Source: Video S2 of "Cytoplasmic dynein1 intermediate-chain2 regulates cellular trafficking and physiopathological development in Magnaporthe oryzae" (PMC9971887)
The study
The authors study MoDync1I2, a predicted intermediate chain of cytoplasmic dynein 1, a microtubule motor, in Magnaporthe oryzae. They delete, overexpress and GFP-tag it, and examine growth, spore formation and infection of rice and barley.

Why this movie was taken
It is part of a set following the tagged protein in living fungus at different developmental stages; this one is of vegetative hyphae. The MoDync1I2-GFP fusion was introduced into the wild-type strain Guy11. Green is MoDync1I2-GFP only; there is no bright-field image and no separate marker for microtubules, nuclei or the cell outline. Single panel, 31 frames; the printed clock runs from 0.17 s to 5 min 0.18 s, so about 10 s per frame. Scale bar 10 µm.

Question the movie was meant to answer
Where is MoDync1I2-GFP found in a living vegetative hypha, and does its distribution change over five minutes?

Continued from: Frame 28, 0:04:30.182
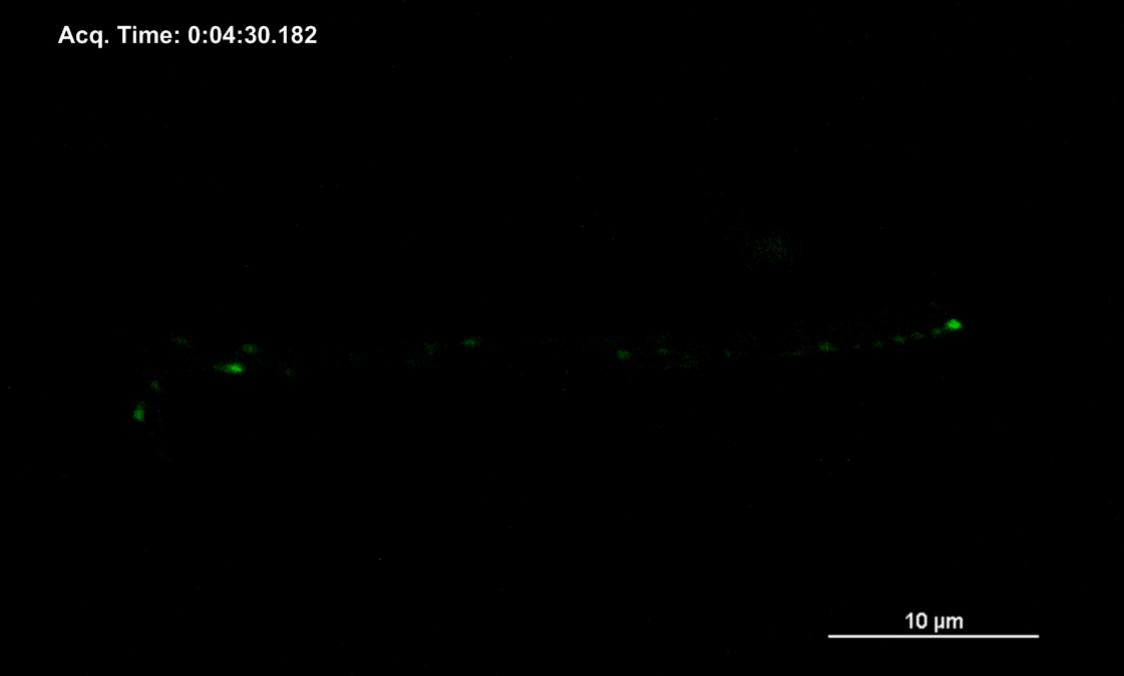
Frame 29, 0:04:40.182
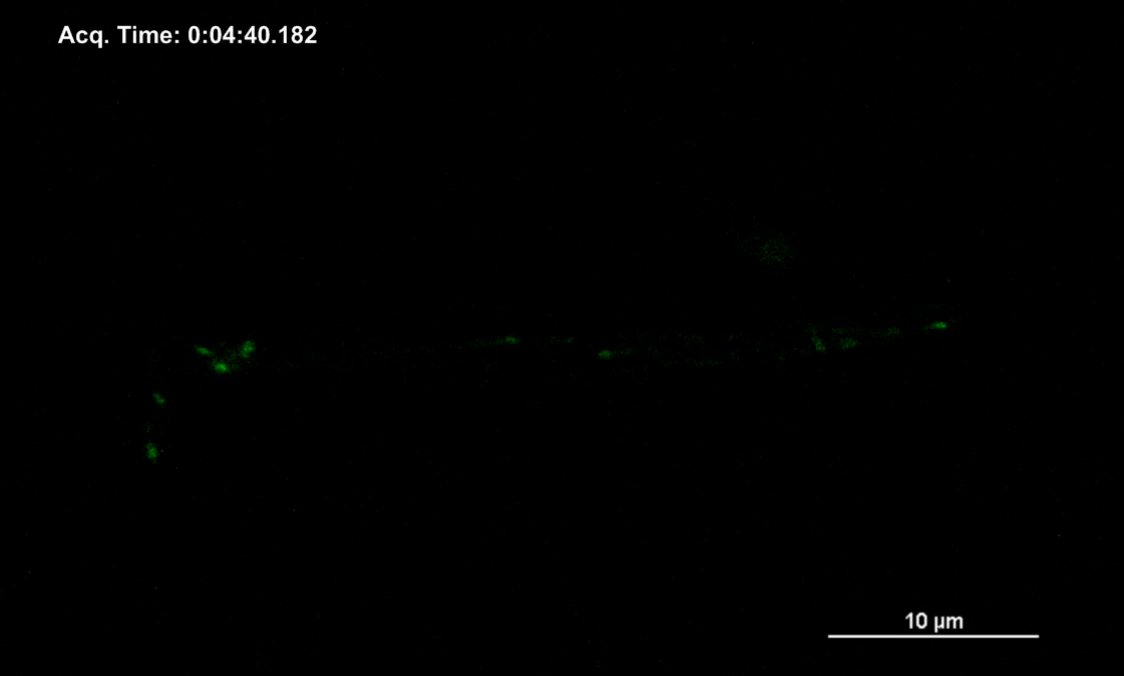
MoDync1I2-GFP stops advancing at the hyphal tip and begins to thin out, as expected if its plus end has met the apex and paused or begun to shrink. The comet now lies about 0.6 µm farther back, dimmer and stretched. Such a small net retreat could be brief shrinkage or a follower replacing the front comet. The regular beads are gone, which fits a transient fast run, although lattice clumps could also have dispersed. Two diffuse patches, 4–6 µm behind the tip, occupy the rear of that track.

In mid-cell, one comet probably advanced about 1.9 µm tipward (0.19 µm/s), while another signal lies about 0.8 µm rearward, perhaps a shrinking or oppositely growing end.

At the septum, the bright patch dimmed and shifted about 0.6 µm to the basal side. A neighbour on the tip-cell side brightened in place, and a third patch probably moved in about 1.2 µm from the basal compartment, so several ends converge on the cross-wall from both sides. In the side branch, one comet may have moved about 1.9 µm to the branch tip, refilling it, and another about 0.8 µm inward from the neck. The branch tip may instead have reloaded locally.

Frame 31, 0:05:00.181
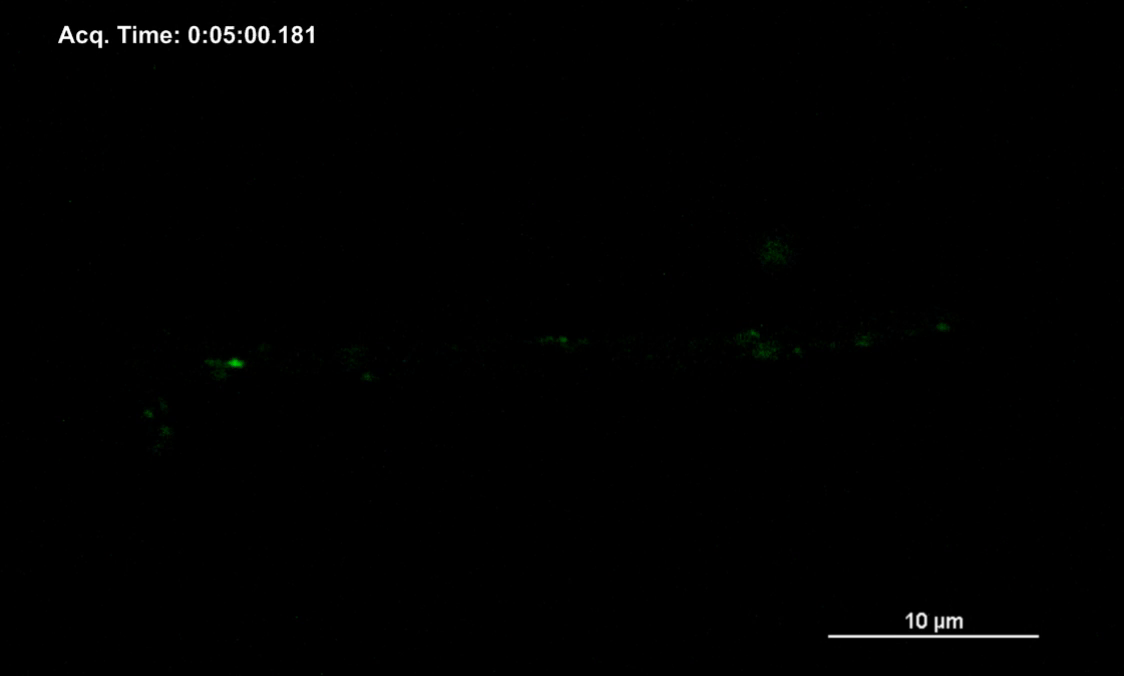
MoDync1I2-GFP is still cycling at the movie's end: it loads at some sites and thins at others, without building a lasting cap at the hyphal tip. The tip patch edged about 0.6 µm forward, then slipped back a similar distance and dimmed; a paused end gradually losing dynein fits this, although focus may contribute. The tip itself has not measurably lengthened in five minutes, so this cycling does not depend on visible tip growth.

In mid-cell, one comet probably moved about 2.5 µm tipward (0.13 µm/s), while another advanced about 1.1 µm and then disappeared.

At the septum, the patch on the basal side crept back about 0.6 µm, stopped on the cross-wall and became the brightest in the hypha, with its basal neighbour now aligned behind it. Dynein may be accumulating at an end halted there, or two ends may be overlapping. In the side branch, the branch-tip patch broke into dim specks while another spot kept moving toward it at about 0.07 µm/s.

Over five minutes, the protein redistributes locally and repeatedly but keeps its overall patchy arrangement, with signal returning most often to the tip, the septum and the branch tip. This supports transport and turnover at plus ends, although without a microtubule marker that remains an inference.

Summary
Cytoplasmic dynein 1 carries cargo toward microtubule minus ends. In other filamentous fungi it first loads at plus ends, where it forms comets (PMC4148197). MoDync1I2-GFP probably behaves this way here. It forms discrete, often elongated patches over a weak, grainy background. The bright-field companion recording of this hypha shows a tip cell about 35 µm long, a septum behind it, and a short side branch just behind the septum. Matched patches move mostly at 0.1–0.25 µm/s, near *Ustilago* microtubule growth (0.18 µm/s, PMC8633829), slower than the 0.44 µm/s average in *M. oryzae* hyphae (PMC10932144), and well below dynein-driven cargo runs.

Patches in the tip cell moved toward both of its ends. One ran about 14 µm to the tip (2:40–4:30), another about 10 µm back to the septum (2:10–3:50). Averaged over the movie, signal peaks at the septum, the branch tip and the hyphal tip, yet each repeatedly gained and lost it:
- hyphal tip: bright at 0:50, gone at 1:00; refilled from 1:10, lost by 2:10; refilled 3:00–3:20, lost at 3:30; refilled by 4:30, dimming by 5:00
- septum: bright around 0:50–1:00, briefly at 2:40, and from 3:50 with gains and losses
- branch tip: bright 0:00–0:50 and 1:40–2:20, briefly again at 4:40

The hyphal tip did not measurably lengthen. Total signal fell by nearly half by 2:10 and partly recovered, so focus changes or bleaching may explain some losses.

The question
The movie answers the question largely. It clearly shows that MoDync1I2-GFP is concentrated in small patches and short streaks, above a weak diffuse signal, and that these recur at the hyphal tip, the septum and the side-branch tip. It also clearly shows that the distribution changes within tens of seconds: the terminal patch at 0:50 is absent at 1:00, and the brightest signal is approaching the tip at 4:00 but on the septum at 5:00. The patchy arrangement itself lasts all five minutes.

The movie does not show what the patches sit on. Microtubule plus ends are the best inference, but patch identities are uncertain at 10 s intervals, and this is one hypha.

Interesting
1. The septum looks like a terminus for dynein comets from both sides: one from the tip cell and one from the basal compartment both stop there by 3:50. In *Neurospora*, EB1 accumulates at septa (PMC3741187); in *Aspergillus*, the septal pore can organize microtubules (PMC10823093). A companion movie of a conidium also shows signal at septa. Confidence: high for location, moderate for arrival, low for mechanism. Test: co-image EB1 and γ-tubulin with a septum marker.

2. Comets diverge from mid-cell, toward the tip and toward the septum (0:00–0:20, 2:40–3:00), as if plus ends grew outward from a central organizer, perhaps a nucleus. Confidence: moderate for the two directions, low for the origin; sliding microtubules or moving vesicles could look similar. Test: add nuclear, tubulin and EB1 markers at 1 s or faster, and check whether a microtubule-depolymerizing drug abolishes the patches.

3. Stopped patches differ in fate: on the septum at 4:10–4:20, one vanished while its neighbour persisted. At 4:30 a row of beads about 0.9 µm apart trailed the tip comet and may record a fast run. Dynein release may be triggered by cargo or by microtubule shrinkage. Confidence: low. Test: use fast, unaveraged imaging with EB1 and early-endosome markers, with and without a cargo adaptor such as a Hook homologue.

